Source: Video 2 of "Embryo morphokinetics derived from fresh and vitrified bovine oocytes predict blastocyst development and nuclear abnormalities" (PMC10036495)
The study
The authors mature and fertilise cow oocytes in vitro, either fresh or after vitrification (ultra-rapid freezing), film the resulting zygotes in culture for up to 8 days, and relate the timing and type of early divisions to later development.

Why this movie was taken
It illustrates the kinds of behaviour around the first division that the authors score as abnormal; the opening title card reads "ABNORMAL CLEAVAGE". Presumed zygotes sit in individual microwells (Well of the Well dish) under oil and are imaged by a compact inverted microscope inside the incubator. The images are greyscale transmitted light, with no fluorescent marker. The movie appears to be an edited compilation with title text; the number and order of clips are not stated. The last frame is labelled "DANIEL110619CONTROL - E4", probably a control embryo (fresh, cumulus-enclosed oocyte); the origin of any other embryos shown is not stated. Pictures were taken every 5 min; playback speed and scale are not given.

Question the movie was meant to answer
In each embryo shown, what happens to the cell outline and to the number and size of cells around the first division?

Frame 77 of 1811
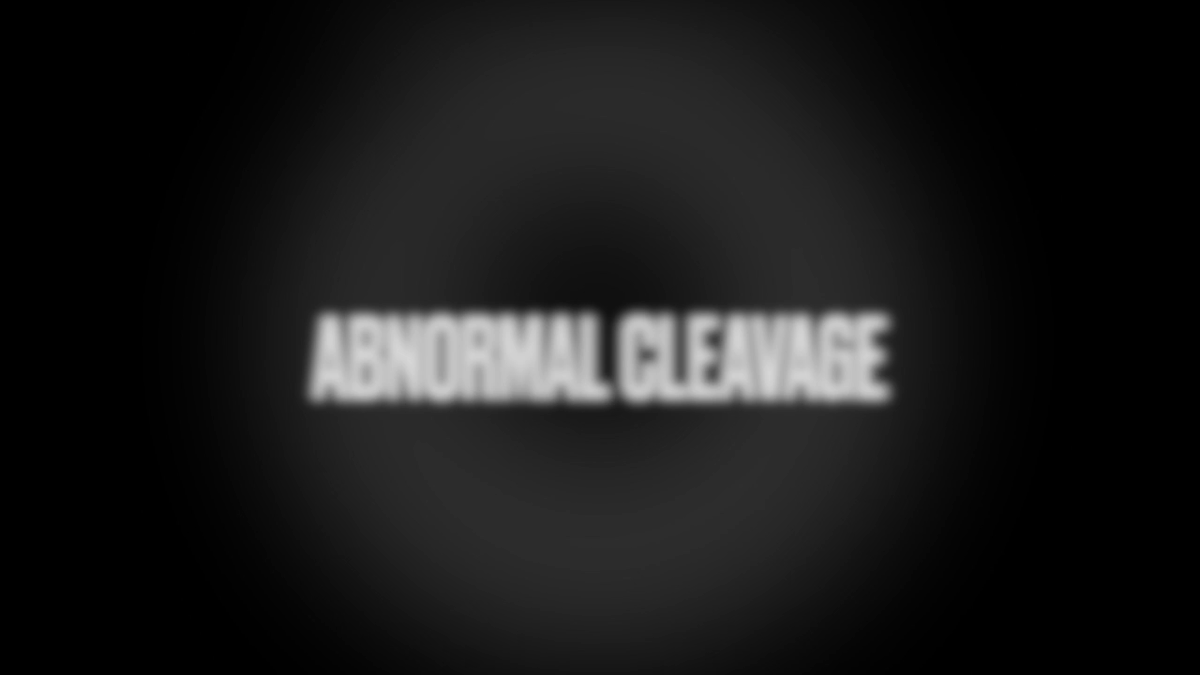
The system is the bovine zygote, a single large, lipid-rich cell enclosed in the zona pellucida, with polar bodies normally lying in the perivitelline space beneath that shell. After fertilisation the maternal and paternal pronuclei form and move together, helped in cattle by the centrosome the sperm brings in. At mitosis the microtubule spindle sets out the chromosomes and signals the cortex where to build an actomyosin ring, which pinches the zygote into two similar blastomeres. The embryo does not grow during these divisions, so cytoplasm is simply partitioned, and the process runs largely on maternal stores, because major genome activation in cattle comes later, around the 8- to 16-cell stage.

The movie will probe how this first division fails. From other work, the possibilities include direct cleavage into three or more cells, often linked to multipolar spindles; unequal division; fragmentation; furrows that regress so that cells re-fuse; and restless cortical contractions before cleavage. Oocyte vitrification could plausibly add to these by disturbing spindle and cortex.

No embryo is visible yet: the frame carries only the title "ABNORMAL CLEAVAGE", so the state of any zygote, including its cell number and outline, cannot be read from it.

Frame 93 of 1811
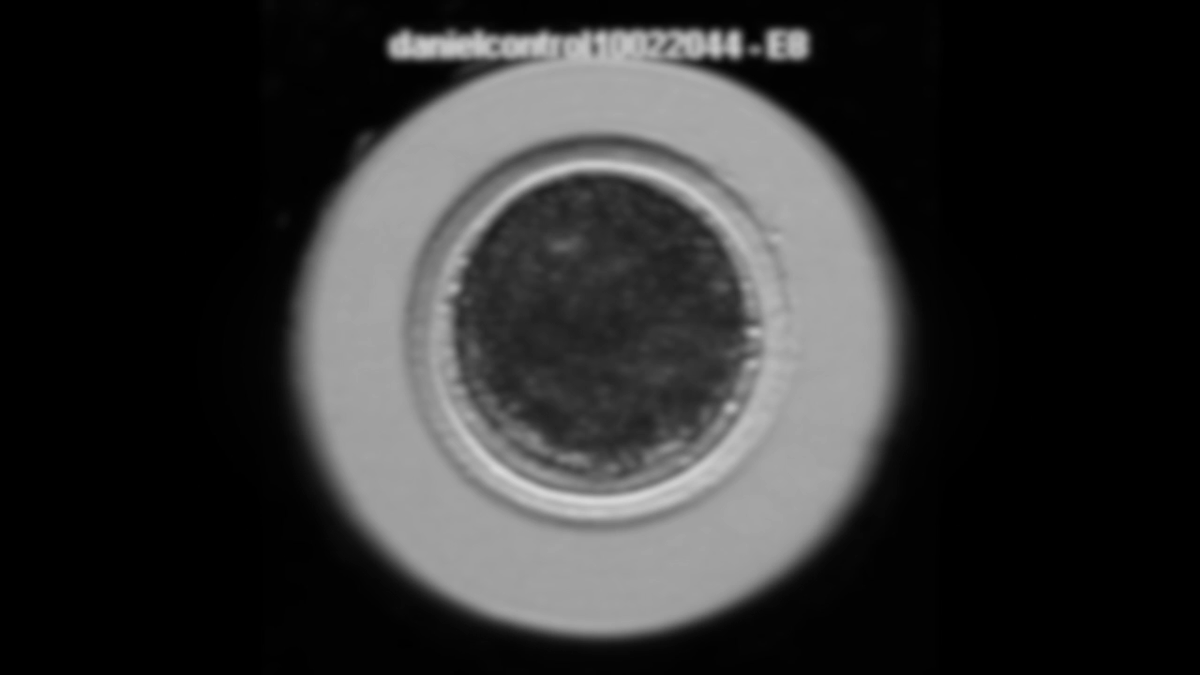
The first embryo is still a single undivided cell: a presumed zygote whose cytoplasm forms one nearly round mass inside the zona pellucida, with no furrow or cell boundary across it. Its smooth outline suggests that cortical actomyosin tension is fairly even and that no contractile ring has yet begun to pinch. The cytoplasm is dark because bovine eggs are packed with lipid droplets, which scatter light. That opacity also hides pronuclei and spindle, so the frame cannot show whether the cell is in interphase or entering mitosis, or prove that it was fertilised. The cell nearly fills the zona, leaving a narrow perivitelline space, wider and more granular along one side, where no polar body can be clearly identified.

The label includes "control", so this is probably from a fresh oocyte; if so, any abnormal cleavage that follows could not be blamed on vitrification. The sharpening from the title is an editing fade, so no cell behaviour has been recorded yet; this is the baseline of one cell.

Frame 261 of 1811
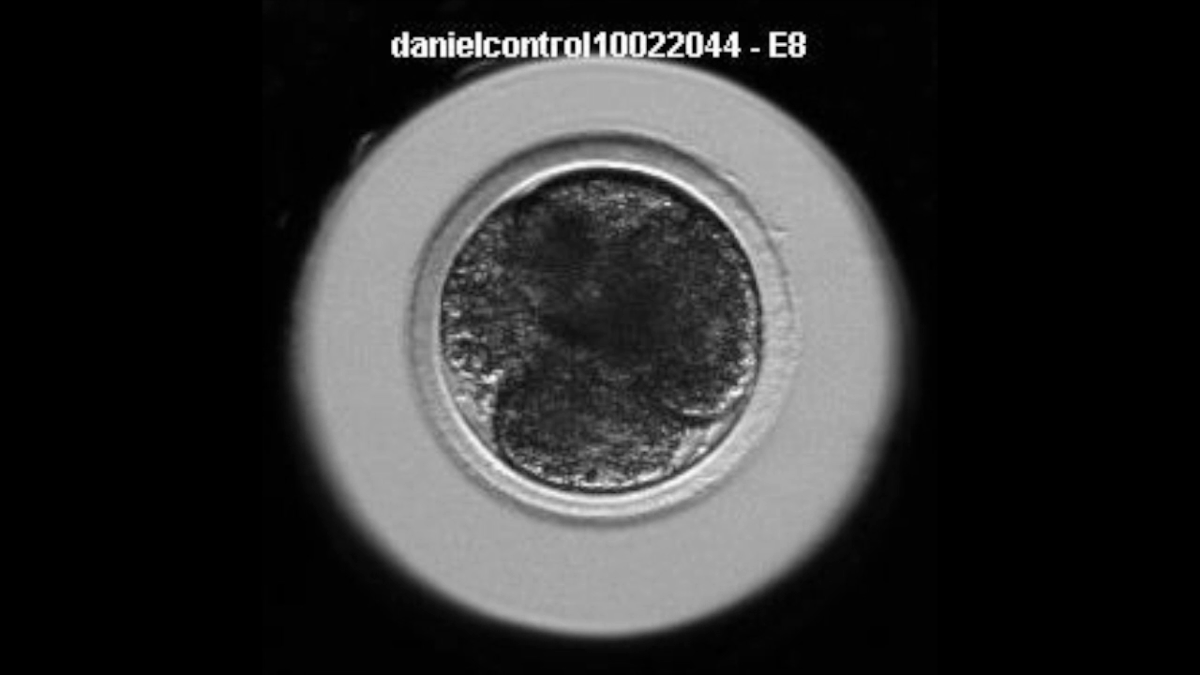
The zygote stays one round cell for most of this interval, then cleaves abruptly into an irregular set of lobes instead of two clear, equal blastomeres. During the long quiet phase no furrow forms; the cell spreads slightly toward the zona and draws back again just before dividing. Dents then open together on two flanks, and by the end one rounded lobe is set off from a larger mass by deep indentations on two sides, with a paler, granular area beside them and small vesicle-like bodies near one cleft. Three or more cells seem likely, but overlap and dark lipid prevent a firm count.

Actomyosin furrows have evidently ingressed from more than one place, which suggests direct cleavage. A single multipolar spindle could place such furrows, but it is not the only route: in labelled bovine zygotes, separate parental spindles that failed to join, or an extra paternal one, were also found, and the four multipolar divisions filmed live showed no tripolar spindle [PMC9528162]. Alternatives are an unequal two-cell division with membrane blebbing and fragmentation, or a brief two-cell stage that went unseen. Spindle and chromosomes are invisible here, so the cause remains a guess.

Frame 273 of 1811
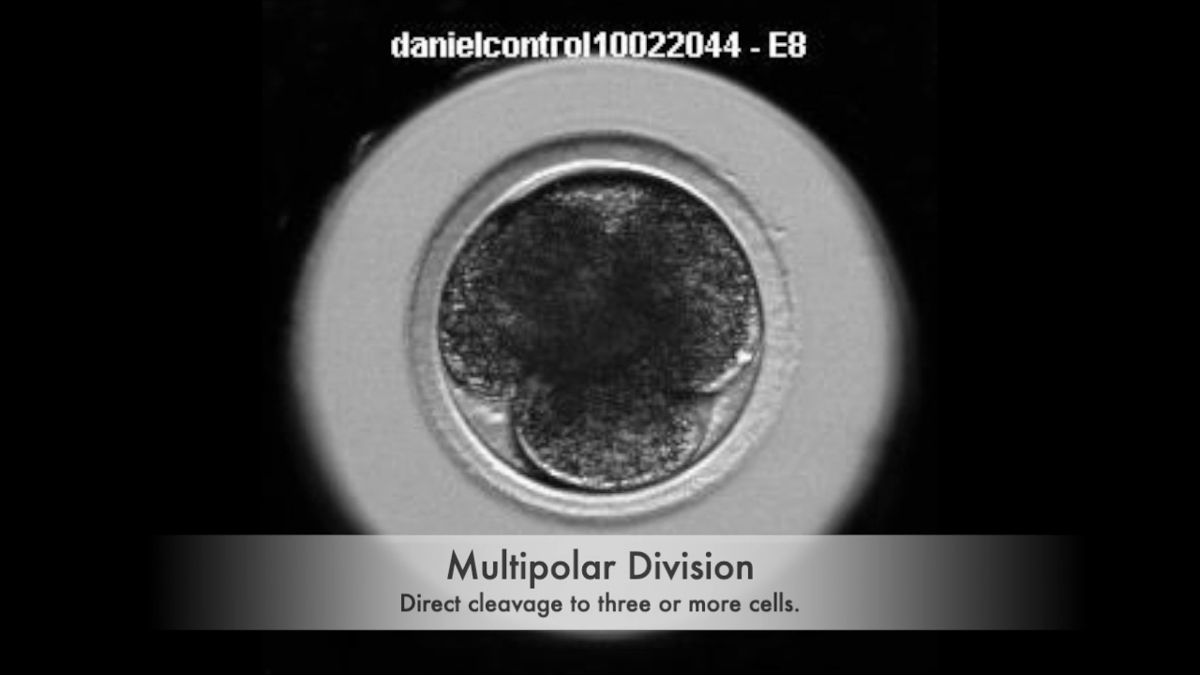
The embryo is settling into three cells: the lobes left by the abrupt cleavage round up and the clefts between them sharpen. The lobe set off earlier now bulges as a smooth blastomere with a clear cleft on each side. The larger mass now looks like two broad cells, with a paler notch between them on the side opposite that blastomere. The irregular, granular flank has become a rounded contour and its vesicle-like bodies are less evident, which weakens the blebbing and fragmentation explanation. The rounding probably reflects cortical tension evening out once the furrows have ingressed.

The authors' caption, direct cleavage to three or more cells, fits this trefoil. One tripolar spindle or two unjoined spindles could place three furrows. In other work on bovine zygotes that cleaved this way, all 25 embryos analysed carried whole-genome errors in at least one blastomere, and about a third had a blastomere with no complete nucleus [PMC9528162], so three cells need not mean three nuclei. Dark cytoplasm still hides the spindle, the nuclei, the central boundaries and any cell lying underneath, so three is a minimum apparent count and complete separation is unproven.

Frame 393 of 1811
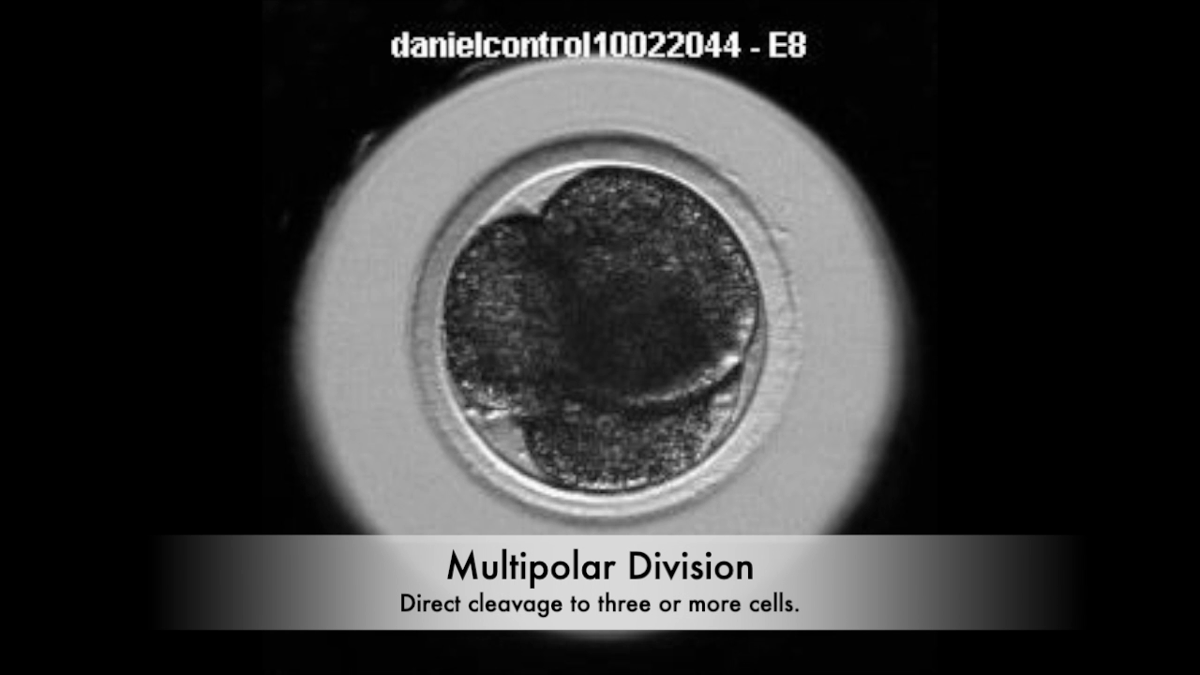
The three cells finish separating and then hold still, with no further division or re-fusion. Early in the interval the shallow notch between the two broad cells becomes a sharp cleft, and the larger of them rounds up into a smooth dome. Its curved edge can now be followed far across the face of the lone blastomere, which settles against it and looks flattened. After this quick rearrangement the outlines barely change, as expected of blastomeres that have relaxed their cortex after cytokinesis and entered interphase, though no nuclei are visible to confirm that.

The lasting clefts strengthen the case for three true blastomeres over a transient ruffling of the cortex, and they fit a tripolar spindle, still inferred. One cell looks clearly larger than the other two, so cytoplasm was probably shared unequally. Its dark centre is probably where cells overlap, stacking lipid in the light path, so true volumes and any hidden fourth cell remain uncertain.

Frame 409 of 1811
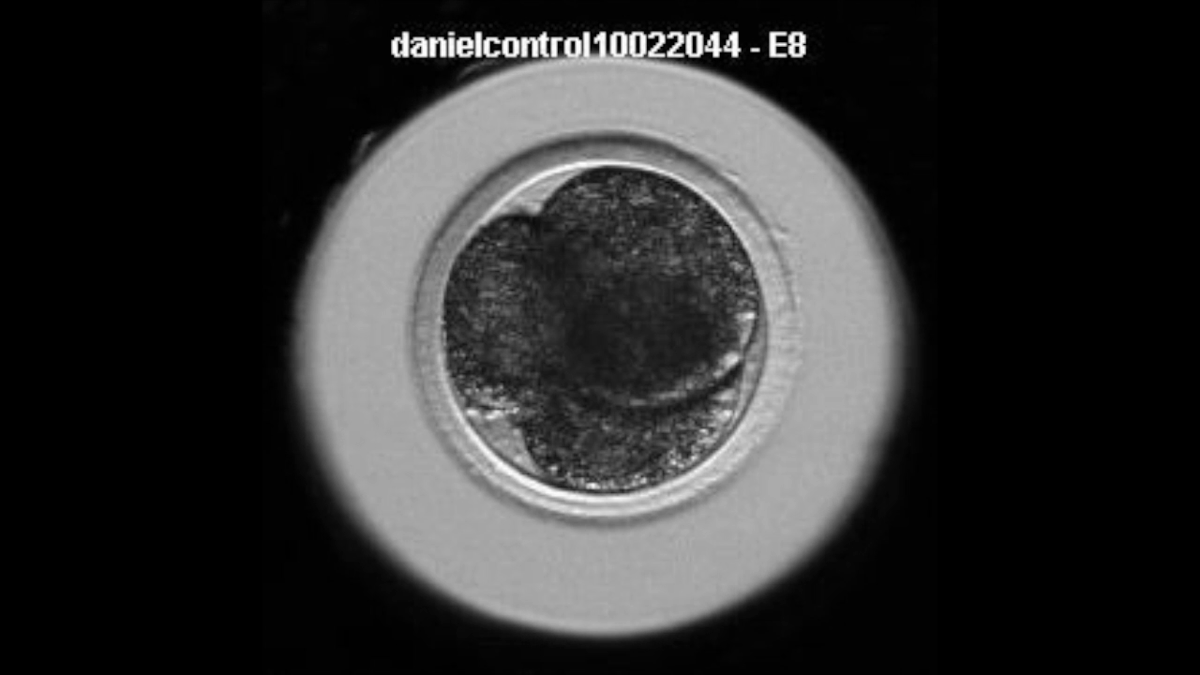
The three blastomeres hold their arrangement: no furrow deepens or regresses, no cell divides again, and the cleft between the two broad cells and the curved boundary against the lone blastomere stay where they were. That quiet suggests the contractile phase is over and the cells are probably in interphase, with cortical tension and contact with their neighbours and the zona holding their shapes. The fine grain of the cytoplasm shifts slightly, which could be lipid droplets and organelles still moving, but it is no more than frame-to-frame flicker and cannot be read as a sign of viability.

The persistence adds a little more weight to a stable three-way partition rather than furrows about to re-fuse. It says nothing new about how the chromosomes were shared, and the tripolar spindle remains an inference. Only the caption has faded, so this stretch records stability over a short time, not developmental arrest.

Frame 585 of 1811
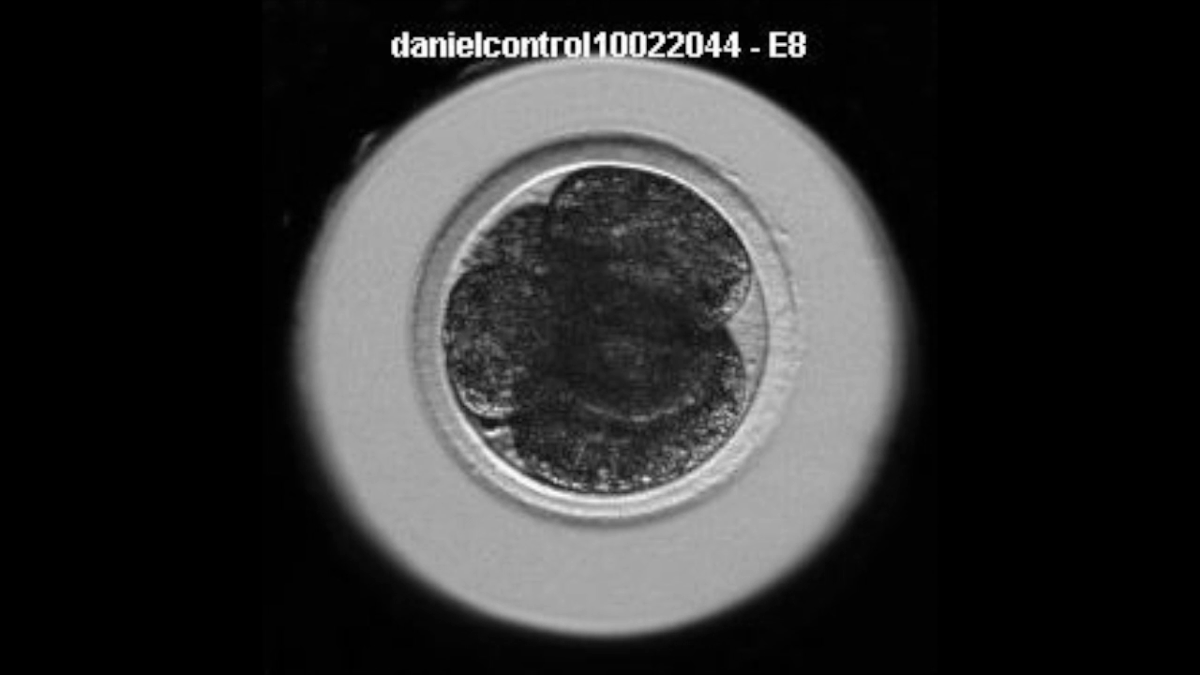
The embryo breaks its pause and goes through a new round of cleavage. For the first half of the interval the three blastomeres mostly hold still, pressed more evenly against the zona, and the boundary to the lone blastomere becomes fainter. Then, abruptly, the smaller broad cell splits into a rounded blastomere and a paler one partly behind it, while a deep notch opens in the flank of the largest cell. The new cells then round up and the notch sharpens, as the cortex tightens around separate daughters.

Furrows appearing close together suggest near-synchronous mitoses, so the earlier quiet was probably interphase. At least four outlines are visible, and the persisting inner arc suggests five or more; whether the lone blastomere divided is unclear. Rearrangement may have exposed some contours, but the split across a formerly continuous cell favours division. Maternal stores probably still drive this cycle, so continued cleavage does not show that the chromosomes were shared correctly.

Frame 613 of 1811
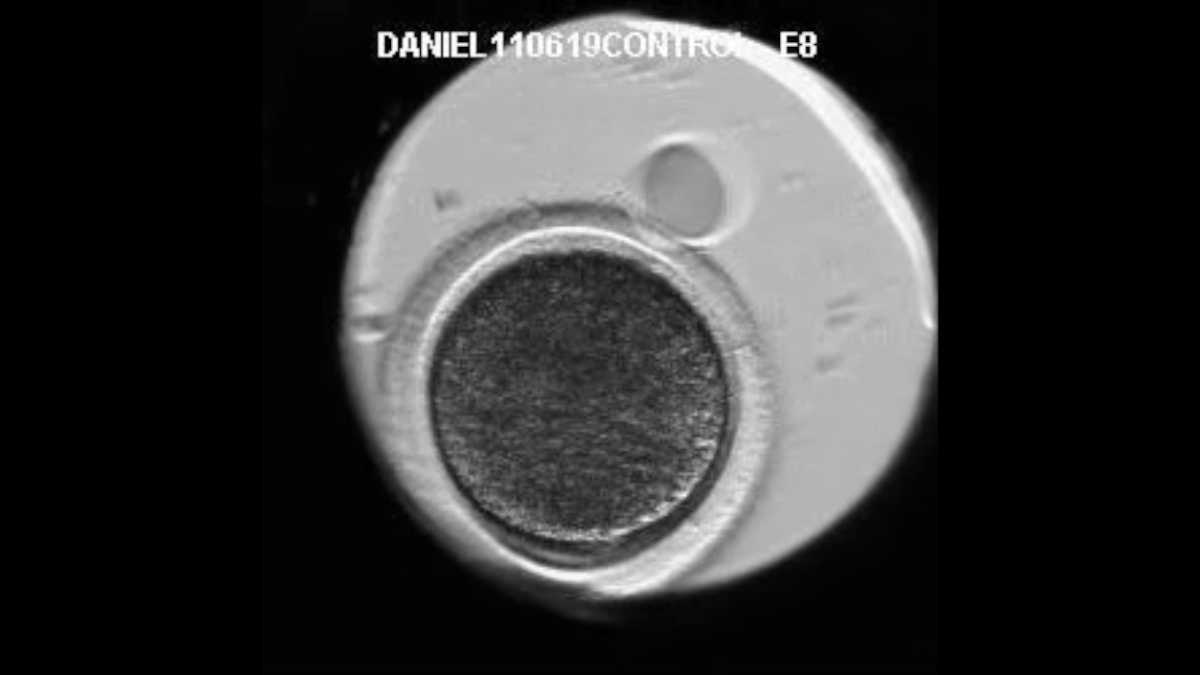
A second control embryo now replaces the first, and it is again a presumed zygote before its first division: one cell, almost perfectly round, with no furrow or lobe. The multicelled embryo was not seen to change further before the film cut away, so this is a different individual and not blastomeres fusing back together.

The new cell's smooth, even edge suggests balanced cortical tension, with no contractile ring or surface ruffling yet. Its cytoplasm is finely granular and dark with lipid, slightly paler along part of the rim, perhaps because organelles are sparser or the cell is thinner there. Pronuclei and spindle stay hidden, so fertilisation and cell-cycle stage are unknown. A narrow perivitelline space surrounds the cell, wider on one side, and no polar body is clear.

The smooth round body nearby lies outside the zona, so it is not a blastomere, polar body or fragment of this cell; it is probably a droplet or debris in the well.

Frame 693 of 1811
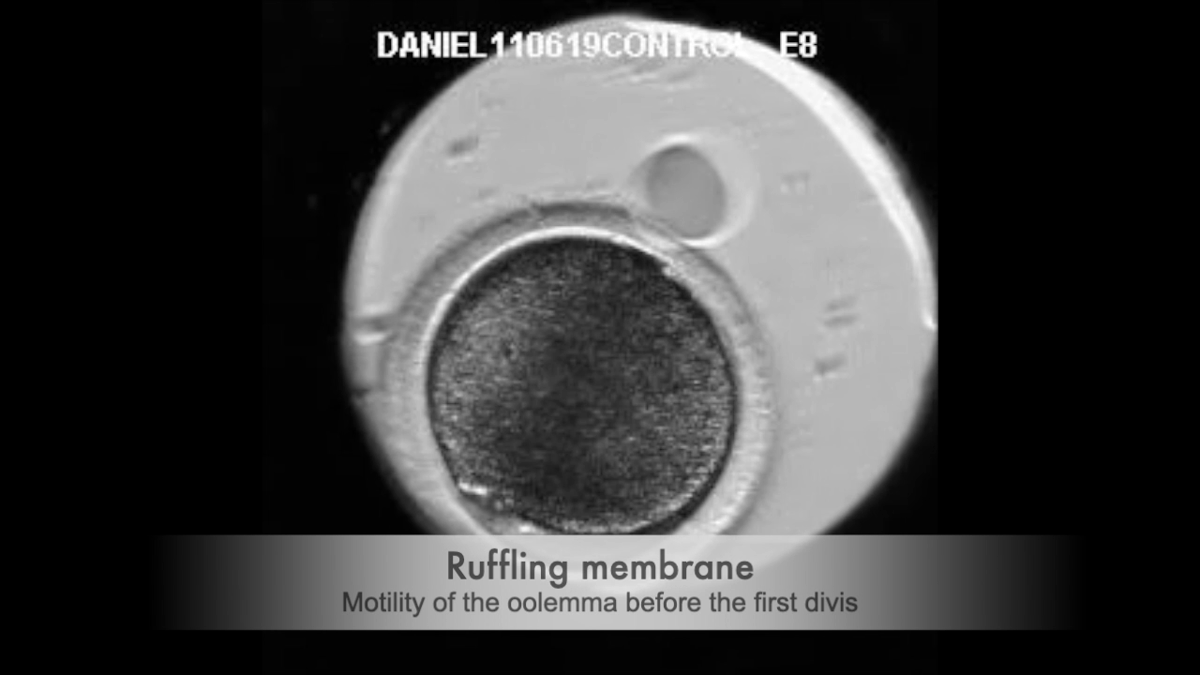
The zygote reorganises its interior first, and then its cortex becomes active while the cell is still undivided. Well before the outline changes, cytoplasm along one side pales and the centre darkens: that margin goes from about as bright as the centre at the start to twice as bright by the end. Lipid droplets and organelles are probably being gathered inward by cytoskeletal forces, although a change in cell thickness could contribute.

The cell stays smooth and round for most of the interval, then quickly flattens along one flank, with slighter flattening opposite. Small irregularities appear at the rim opposite, and almost at once the flattened flank is shallowly indented with bright irregularities of its own. The authors' caption calls this membrane ruffling, motility of the oolemma (the egg's plasma membrane) before the first division. Patches of actomyosin probably contract unevenly, pulling the surface inward in places, as the cell approaches or enters mitosis.

The two disturbed sites lie roughly opposite each other, so they could also be an early furrow. No cleft crosses the cell yet; whether the dents relax or deepen will separate ruffling from cleavage.

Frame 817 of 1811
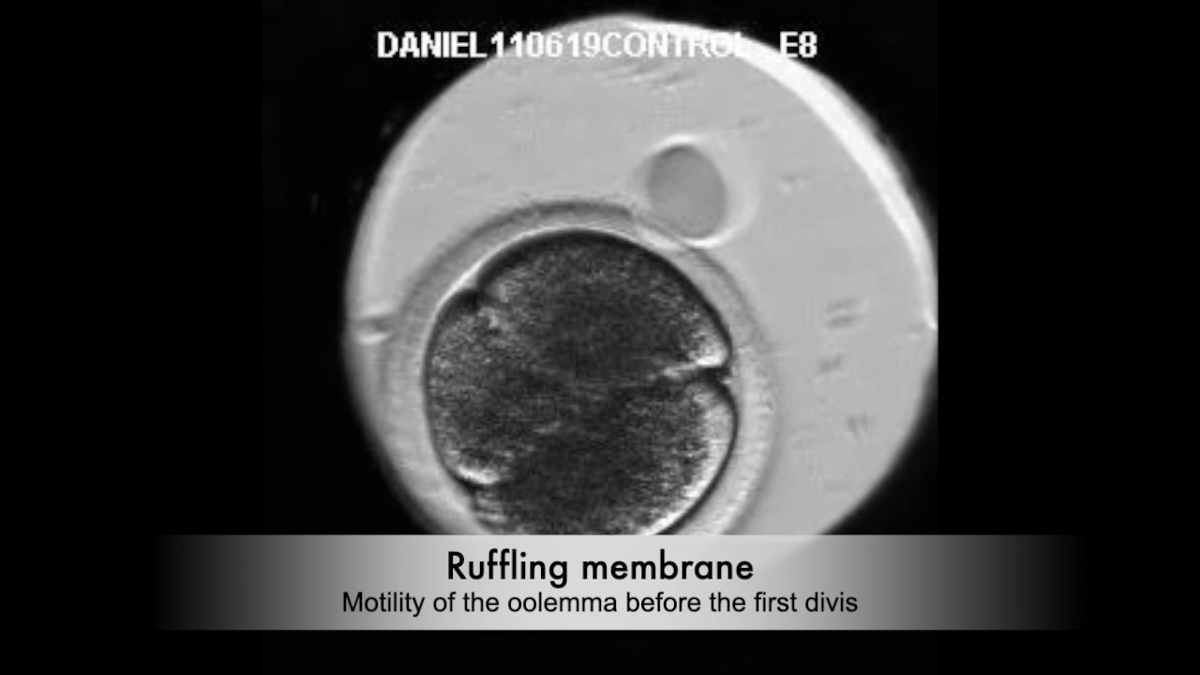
The zygote's cortex goes through a storm of ruffling, calms, and only then cleaves. The flattened flanks give way to scallops and small folds around most of the visible rim, consistent with uncoordinated actomyosin contractions pulling the oolemma inward. The cell then becomes smooth and round within a few frames, still undivided, so the early dents were mainly ruffling and not a furrow. That recovery also argues against lysis or permanent fragmentation.

Lipid follows the same rise and fall. As ruffling peaks, the dark material is drawn most tightly to the centre and the margins are two to three times brighter; during the smooth phase the contrast drains away, so the cytoplasm is nearly even again before any furrow opens. The inward pull was therefore probably part of the ruffling state and relaxed with it, instead of being caused by the furrows.

Deep notches then open on two nearly opposite flanks, and a third follows, so that three clefts cut the outline by the end, the sharpest extending well into the cytoplasm. Three clefts suggest three lobes, so this embryo may also be cleaving directly into three cells, perhaps on a multipolar spindle. Their inner ends fade in dark cytoplasm, and part of the cell is hidden by the caption, so complete separation is unproven. Ruffling preceded this cleavage, but one embryo cannot show that it caused it.

